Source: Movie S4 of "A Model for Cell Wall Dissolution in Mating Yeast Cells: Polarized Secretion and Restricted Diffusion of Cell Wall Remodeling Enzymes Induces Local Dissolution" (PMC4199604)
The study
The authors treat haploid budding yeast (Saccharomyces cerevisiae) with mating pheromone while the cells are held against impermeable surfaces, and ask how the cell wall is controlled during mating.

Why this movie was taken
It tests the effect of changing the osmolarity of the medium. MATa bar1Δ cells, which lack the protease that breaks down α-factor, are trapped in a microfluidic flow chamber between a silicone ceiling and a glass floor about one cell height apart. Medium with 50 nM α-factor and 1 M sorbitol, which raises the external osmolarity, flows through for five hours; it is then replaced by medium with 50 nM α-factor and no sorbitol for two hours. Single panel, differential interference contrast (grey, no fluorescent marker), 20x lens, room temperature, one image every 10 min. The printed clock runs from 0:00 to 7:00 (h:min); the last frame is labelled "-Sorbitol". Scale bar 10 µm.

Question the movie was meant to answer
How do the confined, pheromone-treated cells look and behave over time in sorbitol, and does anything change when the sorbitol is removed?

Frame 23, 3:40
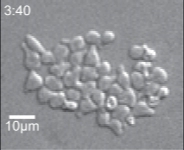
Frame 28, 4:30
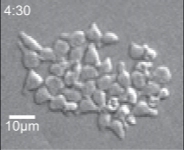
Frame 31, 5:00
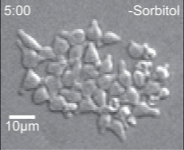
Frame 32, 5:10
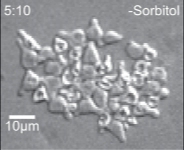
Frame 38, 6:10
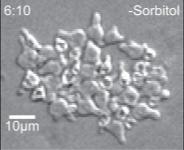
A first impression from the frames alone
Synchronous collapse of about a dozen cells within one 10-min step of sorbitol withdrawal, while neighbours stay smooth. Frames: many smooth cells become refractile, shrunken or dark-centred between 5:00 and 5:10, against about ten scattered losses in the preceding 160 min. Knowledge: a sudden osmotic drop raises turgor until glycerol leaves. Inference: five hours of pheromone-driven remodelling left many walls near their load limit, and sorbitol was masking this. The all-or-none split between touching neighbours suggests a threshold set by each cell's own wall or glycerol export. Plain hypo-osmotic shock is not excluded because this movie has no step without pheromone.

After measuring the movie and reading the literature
Mating-ready yeast burst when the sugar is removed
In one clump, about 10 of 31 living yeast cells that had been held between two surfaces in mating hormone collapsed within ten minutes of the protective sugar sorbitol being washed away, and the source paper already shows and counts this in the same clump as bursting through weakened walls.

What this movie cannot settle comes first. It has no washout without pheromone, no unconfined cells and no dye for broken membranes, and the paper's text, Methods and figures that I read supply none of these for the washout. One part of the finding also came out against: the split between failing and surviving cells is not cleanly all-or-none. Over 31 living cells the change in texture is continuous, and two cells that look collapsed changed no more than some that look smooth.

The collapse itself is real. Between 5:00 and 5:10, more than a fifth of the cluster's pixels change strongly, five times any other step, without drift or added noise. By eye, 10 of 31 living cells become bright-rimmed, shrunken or dark-centred while neighbours keep their outlines. Eight of the ten keep clearly raised texture two hours later; one falls back by over half and one shows nothing by this measure, although all ten still look collapsed. At least two other cells fail an hour or more later, so not every loss belongs to the step. In the three movies without washout, 12 arrowed deaths are spread out, though one small cluster has two in one step.

The likeliest cause is osmotic lysis. In sorbitol, yeast rebuild internal pressure with glycerol; removing sorbitol raises the pressure difference, and walls weakened by pheromone-driven enzymes fail. The timing is seen; the weak walls are inferred. The paper's other experiments support it indirectly: adding sorbitol limits further deaths, fusion and glucanase deletions reduce them, and confinement without pheromone kills few cells. Plain hypo-osmotic shock is less likely, since wild-type yeast normally vent glycerol through Fps1 and survive, but it is not excluded. Position and contact did not detectably predict who failed, with little power.

None of this is new. The authors designed the washout to produce this result, report that deaths more than doubled, and plot it over at least three trials. Figure 5B shows this cluster, with nine earlier and eleven new deaths arrowed by my count. Those new deaths span twenty minutes, and one arrowed cell had already changed by the 5:00 frame; as that frame carries the '-Sorbitol' label, its medium at death is uncertain.

The observation is confirmed for this one cluster, the explanation is essentially the authors' own, and what remains is a missing control and an untested idea. Interest is low.

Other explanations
1) Plain hypo-osmotic shock independent of pheromone, about 20% as the main cause. For: abrupt step from 1 M sorbitol, no pheromone-free washout shown. Against: Fps1 opens within seconds and is needed to survive such a shock, according to an opened paper, so wild-type cells normally survive; about 19-21 of 31 living cells here survived the step. Not excluded. 
2) Differences in glycerol content or export decide who fails; about 20% as an important contributor (overlaps with the others). No measurement bears on it. 
3) Position or neighbour effect: edge distance p = 0.14; 4 adjoining collapsed pairs against 3.1 expected, p = 0.36. Low power with 10 collapsed cells, so not excluded. 
4) Focus, refractive-index or display artefact as the whole effect, <3%. Small changes in smooth cells (up to +9.4) may reflect the medium change or cell movement, but the large changes are cell-specific, persistent, and leave the background unchanged. 
5) Reversible shrinkage, <5%: lower external osmolarity should swell cells, and 8 of 10 keep their raised texture to 7:00.

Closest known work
PMC4199604 (source, opened) is the nearest: same movie, event and cells, quantified over several trials, with essentially the same explanation. Nothing observed is left as new; only the proposed threshold/glycerol-export wording differs, and it is untested. 
PMC2773846 (opened in passages): Fps1 needed to survive hypo-osmotic shock; rgc1/2 mutants retain glycerol and lyse, rescued by sorbitol. Same principle; no pheromone or confinement. 
PMC8703914 (abstract only, not opened): wsc1 diploids die from loss of wall integrity, suppressed by osmotic support; no washout. 
PMC12363806 (abstract only, not opened): wall integrity pathway down-regulated at mating contacts; different assay.

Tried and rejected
All-or-none split: not supported, changes are continuous over 31 cells. Drift, noise or repeated-frame explanation of the step: rejected. Synchronous step in Movies S1-S3: none comparable, although S3 has two deaths in one step. Position or contact as predictor: no detectable effect, low power. Swelling burst at washout: cluster outline +2.7% in the step against about 2% per step before, so nothing clear beyond growth. Full recovery of collapsed cells: none seen by eye, though the texture measure cannot show persistence in one cell and falls by over half in another.

